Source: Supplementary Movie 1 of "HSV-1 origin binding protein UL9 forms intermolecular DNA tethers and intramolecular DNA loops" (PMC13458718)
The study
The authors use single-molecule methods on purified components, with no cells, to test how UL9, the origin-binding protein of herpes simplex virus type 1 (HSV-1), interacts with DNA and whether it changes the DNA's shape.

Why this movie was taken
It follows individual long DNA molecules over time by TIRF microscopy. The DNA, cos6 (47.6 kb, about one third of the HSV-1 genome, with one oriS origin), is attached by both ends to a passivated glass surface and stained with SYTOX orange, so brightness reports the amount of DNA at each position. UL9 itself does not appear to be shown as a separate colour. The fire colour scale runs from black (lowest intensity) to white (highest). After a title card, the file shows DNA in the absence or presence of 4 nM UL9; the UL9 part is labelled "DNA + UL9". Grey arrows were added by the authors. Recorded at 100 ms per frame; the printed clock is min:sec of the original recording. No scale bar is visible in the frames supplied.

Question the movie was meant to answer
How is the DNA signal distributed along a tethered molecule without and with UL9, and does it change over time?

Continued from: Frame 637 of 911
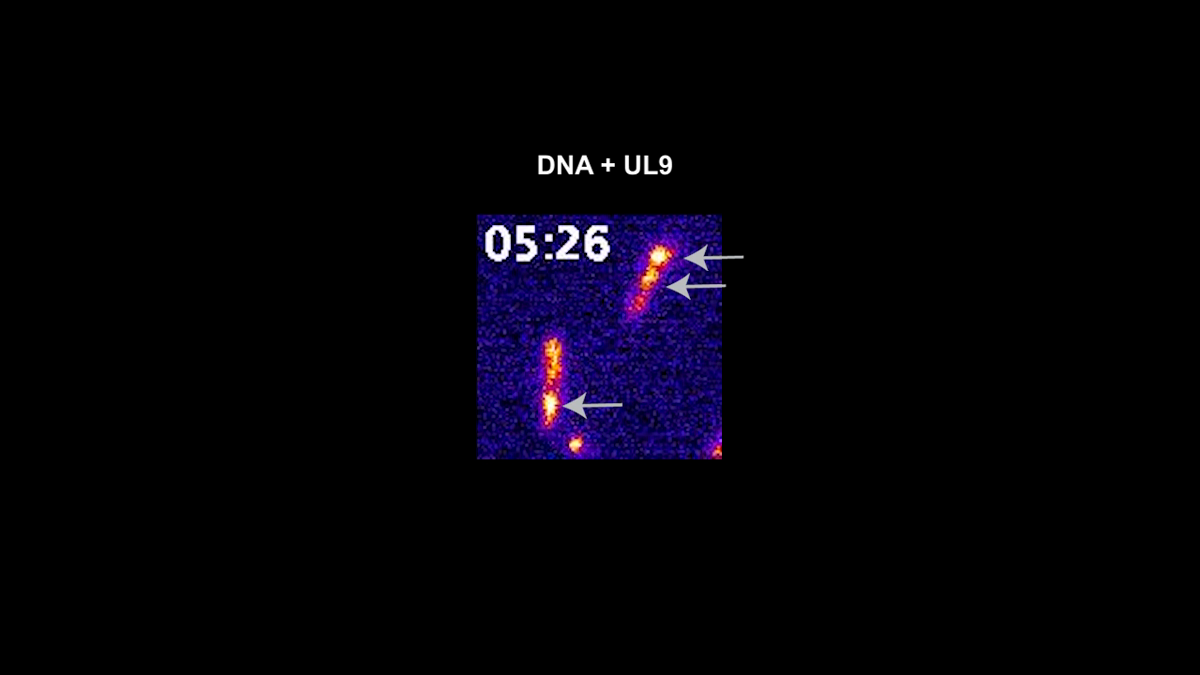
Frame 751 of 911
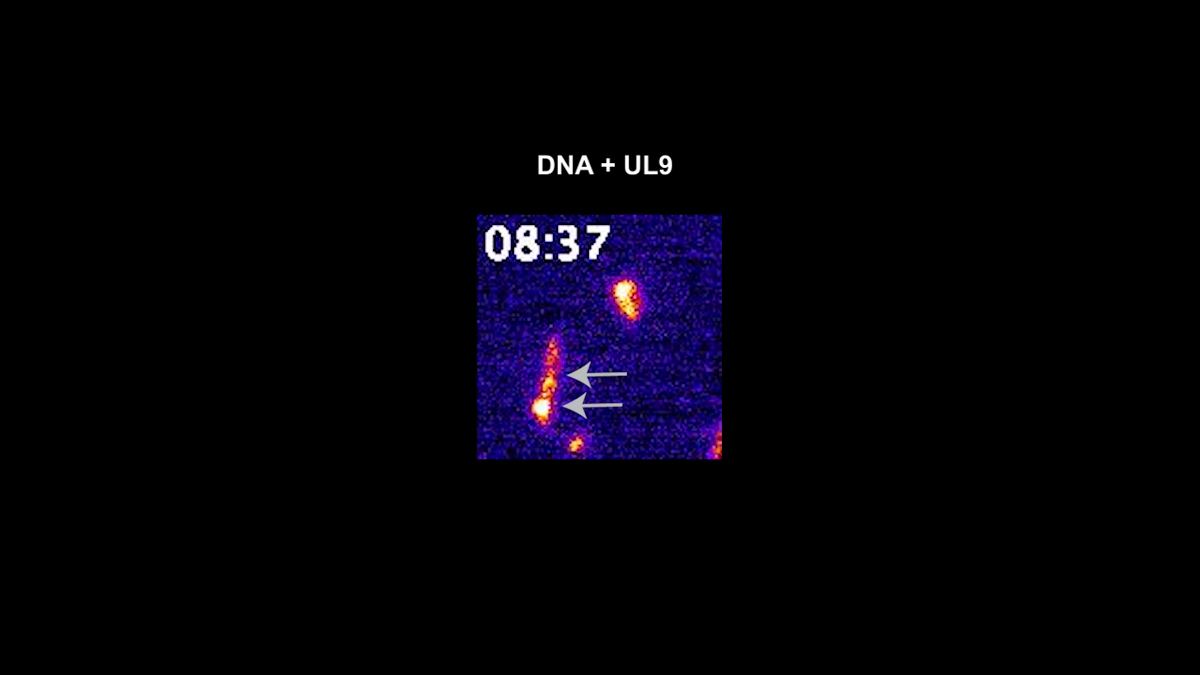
With UL9 present, the lower cos6 molecule holds its focus near the lower anchor in nearly every image from 5:26 to 8:37, while bare DNA reshuffled within seconds. The focus grows to hold about a third of the signal, and the upper arm's share falls by about a third, as if its slack had been drawn in. A lasting UL9-bridged loop is the best reading.

At 6:43 the focus also steps sideways off the line between the anchors, by about an eighth of the tether length, and then hardly moves, while the DNA above keeps bending. A loop free in solution should wander about that line, so the focus has probably also stuck to the surface, perhaps through UL9. From then on its immobility is not evidence for a loop. A smaller concentration between the two lower arrows at about 7:17 and 8:00 may be a second, shorter-lived contact. A pinned plectoneme could look similar.

The upper molecule keeps its excess in the upper third, now often just below the anchor, as at 6:57 and 7:17. Between 8:23 and 8:30 that end lets go and the DNA recoils toward its lower anchor, losing little signal, so most of it remains. Tether failure or a break near the end would explain this.

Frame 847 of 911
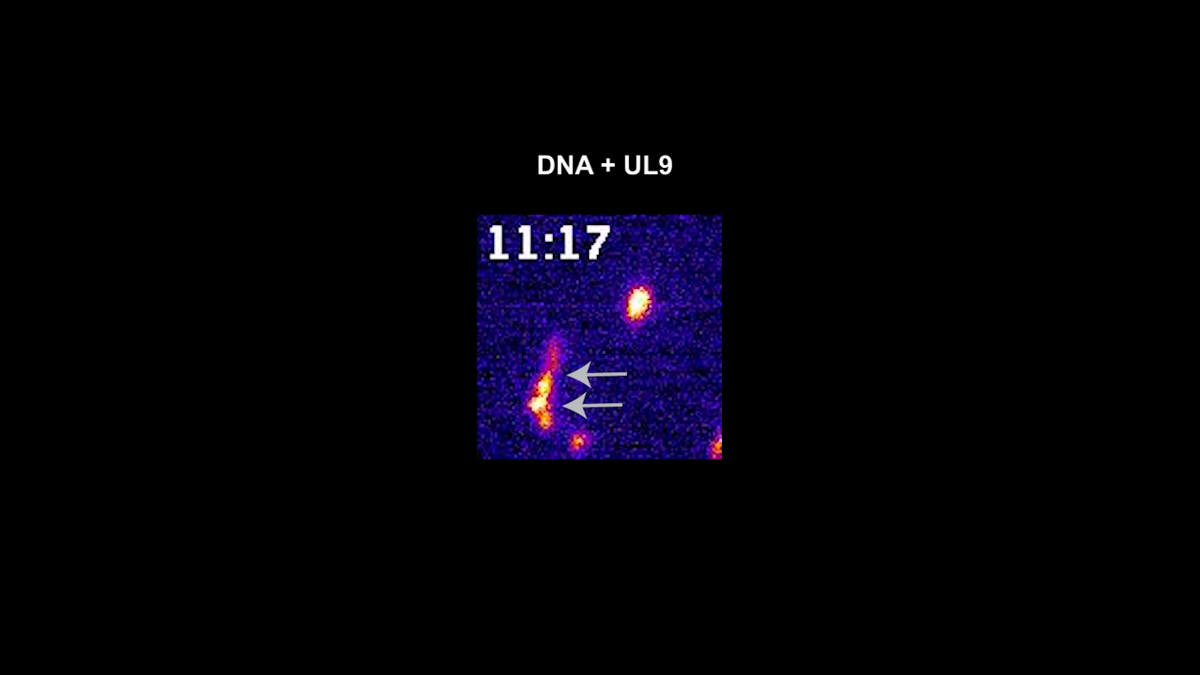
With UL9 present, the lower DNA keeps its focus in every image through 11:17, six minutes after it became steady. Between 8:37 and 8:40 the focus moves toward the upper anchor by about a tenth of the tether length, which exposes a short arm below it, and it then creeps slightly further and stays. It remains displaced to the same side of the line between the anchors and barely moves sideways, while the arm above keeps bending. That supports continued contact with the surface: the step could be DNA slipping through or past a pinned point, a contact re-forming nearby, or slack passing between the arms of a loop.

The focus is not a fixed amount of DNA. It holds a little less by 10:10–11:14, when a second concentration sits near the upper arrow in most images. At 11:17 this second one lies just above the main focus and the upper arm is dim. UL9 bridges may exchange beside a more durable contact, but moving slack would also fit.

The upper DNA, now held at one end, changes shape from forked to round to hooked, yet in no image does it reach much beyond half to three quarters of its former tether length. Loose bare DNA usually reached farther, as did the lower DNA with UL9 before 2:00. UL9 crosslinks are therefore a reasonable explanation, with loss of some DNA or a partly re-caught free end as alternatives.

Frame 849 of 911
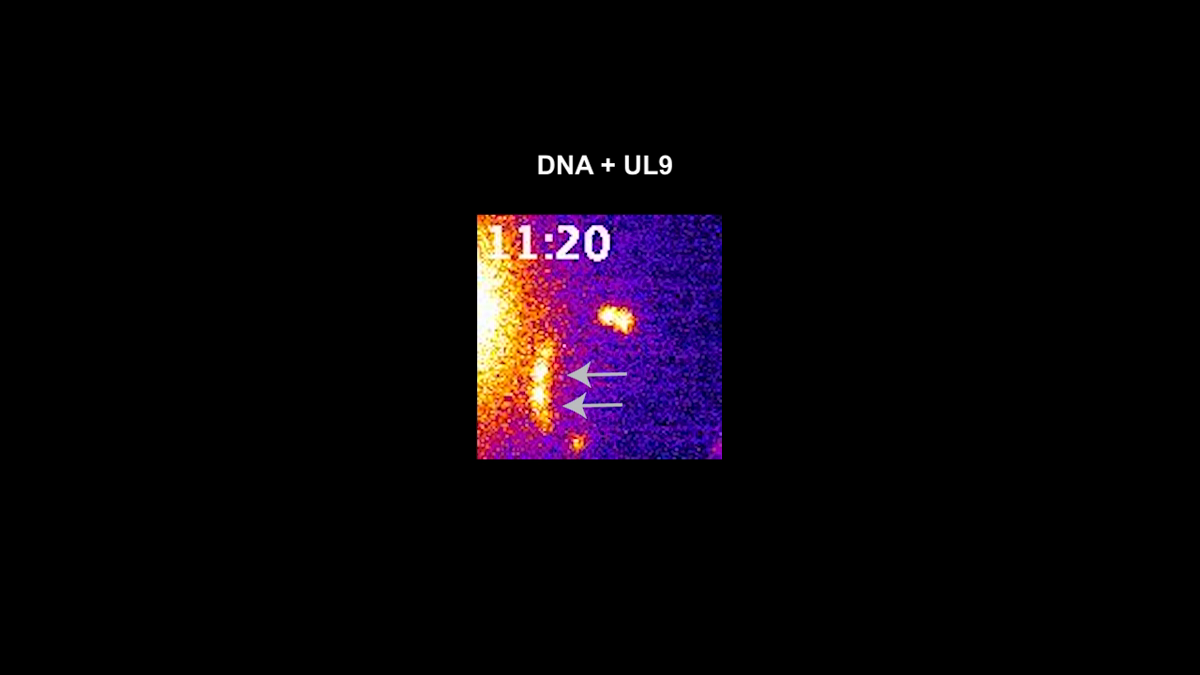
The lower DNA stays compacted in the presence of UL9. Its two concentrations lie closer to the upper anchor than about three seconds earlier, one beside the upper arrow and the other just above the lower arrow, while the ends stay nearly in place. This is probably a return rather than a new displacement: for the preceding minute they mostly lay here, and 11:17 was the exception. The change is at the upper end of what this molecule does between successive images. Slack passing briefly between the arms would explain it, without any contact opening or forming; a mobile plectoneme would look similar.

The broad glow on one side is probably a large fluorescent or scattering object near the surface, perhaps an out-of-focus aggregate. It raises the background under the lower molecule, so its brighter upper arm is not evidence of added DNA, and the exact positions of the concentrations are less certain here.

The upper DNA swings and changes from round to two-lobed but remains compact, fitting either a mobile coil on one anchor or partial UL9 crosslinking.

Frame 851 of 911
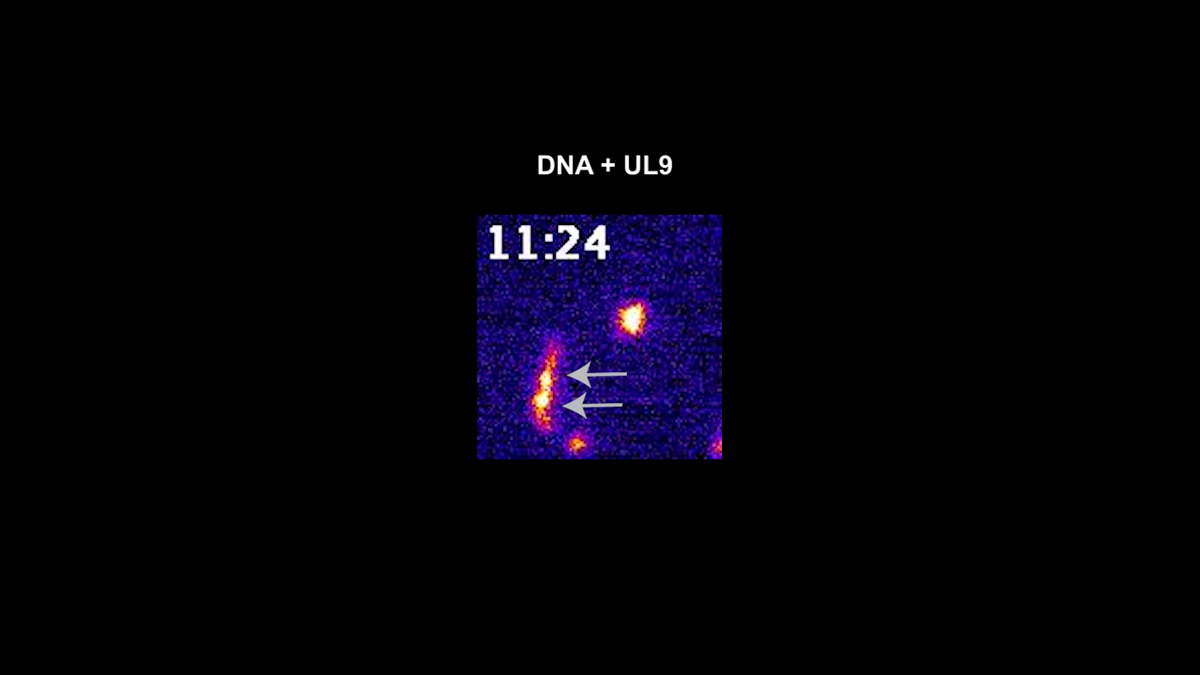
The lower DNA keeps two UL9-dependent or slack-driven concentrations close together, and both persist after the glow has gone. They were therefore DNA and not background. One remains near the upper arrow and the other just above the lower arrow, both shifted very slightly back toward the lower anchor, with the ends still nearly in place. Against the clean background the upper arm is clearly dimmer and tapers to its anchor, as expected if its slack has gone into the foci. Two neighbouring UL9-bridged loops would fit, as would one larger loop coiled into two lobes; a plectoneme remains possible.

The glow vanished within about four seconds, so its source was probably a large object drifting through or past the illuminated layer, not one settled on the glass. It left no visible material on either DNA.

The upper DNA goes from two-lobed to one compact, wedge-shaped mass, so its lobes were not fixed domains. Its coil still rearranges within seconds, whether or not UL9 partly crosslinks it.

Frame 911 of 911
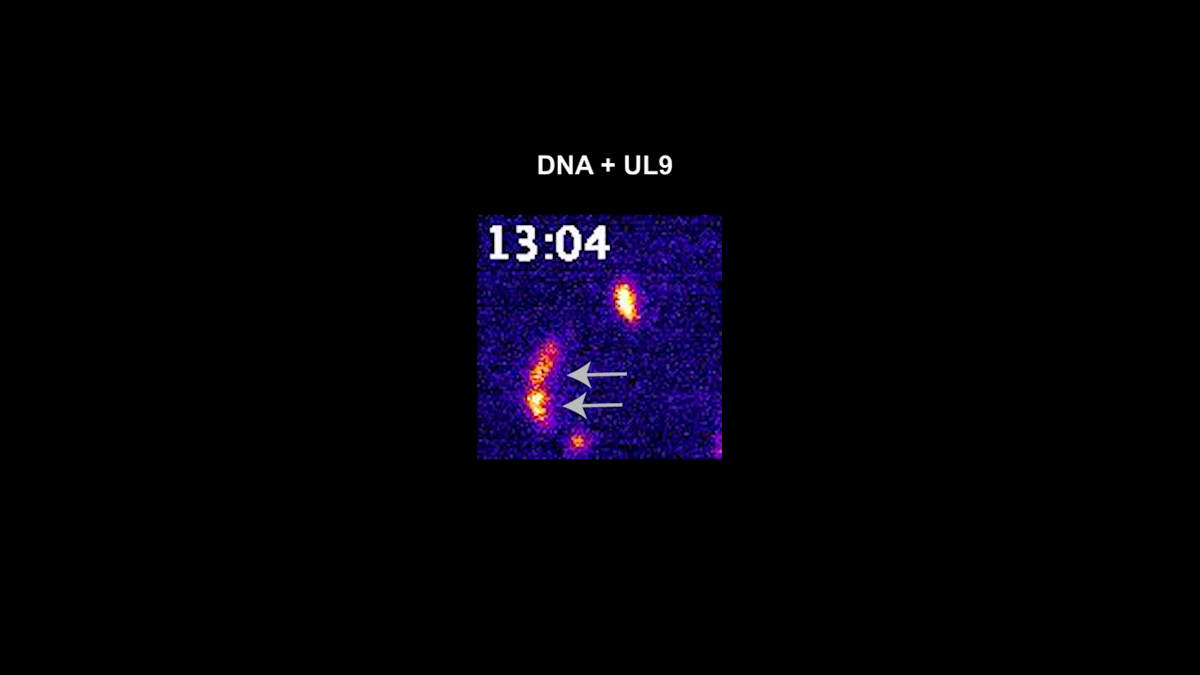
With UL9 present, the lower DNA keeps its concentration just above the lower arrow to the end, at the same place and with a nearly constant share of the signal, about 30%. The second one, nearer the upper arrow, comes and goes: it is strong at 11:57 and 12:27, weak at 12:30 and 12:53, and broad at 13:04. This favours two separable concentrations over one loop coiled into two lobes: a durable contact with a weaker, shorter-lived one beside it. The durable focus stays to one side of the line between the anchors and hardly moves, so it is probably still touching the surface as well.

The upper DNA partly unfolds into a curved rod at 12:47, then shortens, so it is not locked in one shape. It is nevertheless the most compact it has been since it let go, and never reaches as far as loose bare DNA usually did. Progressive UL9 crosslinking would fit, though one molecule cannot establish it.

Overall, the movie supports minutes-long DNA gathering at one place with UL9, most simply through an intramolecular loop that later also stuck to the glass. A plectoneme remains possible, and the control is shorter, with few molecules. Gathering beside an anchor occurred without UL9 too. No lasting bridge between separate DNAs appears, so the intermolecular claim needs other evidence, as does any role for oriS.

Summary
UL9, the HSV-1 origin-binding protein, could reshape DNA by bridging distant segments of one molecule. Because both ends are anchored, a bridge should gather slack into a focus and leave the arms dimmer and straighter. Without UL9 (0:00–3:50), cos6 DNA moved its slack about within seconds, probably thermally. Its excess lay most often beside one anchor and sometimes formed a tight spot there (about 0:36–0:40, 2:00), and a loose-ended molecule coiled and stretched out again.

With 4 nM UL9, the upper molecule also favoured the region beside its upper anchor, about as often and as sharply as bare DNA. Between 8:23 and 8:30 that end let go and the DNA recoiled. The lower molecule first swung on one anchor, and its free end was caught at 2:03. From about 5:13 it carried a focus three quarters of the way to its lower anchor in nearly every image, to 13:04. At 6:43 the focus stepped sideways and became almost immobile, probably on the glass, and at 8:40 it moved about a tenth of the tether length toward the upper anchor. A weaker concentration above it came and went.

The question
The movie answers this partly. Bare DNA has signal along its length, with uneven patches that change from image to image; at 3:50 (frame 349) the doubly held molecule is extended without a dominant focus. With UL9, one of two molecules gathers about a third of its signal into a focus that lasts almost eight minutes, beside a dimmer arm (frames 637, 751, 847 and 911). Distribution changes over time in both conditions, but persistence away from the anchor differs.

A UL9-held loop is the simplest reading for that focus, but a plectoneme or a surface contact is not excluded, since UL9 is not visible. The control is much shorter, with few, different molecules, and shows that coiling and gathering beside an anchor are not UL9-specific. Tethers between molecules and any role of oriS are not shown.

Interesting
1. The lasting focus (from 5:13) first lay on the line between the anchors, then stepped off it at 6:43 and barely moved sideways. UL9 may bridge DNA first and then stick it to the glass. Sure of the step and the immobility, unsure of the cause. Test with fluorescent UL9, other surface passivation, and DNA held away from the surface, for example in optical tweezers.

2. The focus moved toward the upper anchor between 8:37 and 8:40, and stayed. Slack could pass between arms around a closed contact, or a bridge could re-form. Sure of the shift, unsure of the mechanism. Track spots labelled at known sequences, use nicked DNA to test for plectonemes, and compare no nucleotide, ATP and a non-hydrolysable analogue.

3. After one end released (8:23–8:30), the upper DNA typically reached less than half as far from its anchor as loose bare DNA, and became more compact by 13:04. UL9 crosslinks could restrain it. Moderate confidence in the difference, low in the cause: it is one molecule, and the lower DNA stretched with UL9 before 2:00. Stretch many singly held DNAs by flow, with and without UL9, and measure recoil.

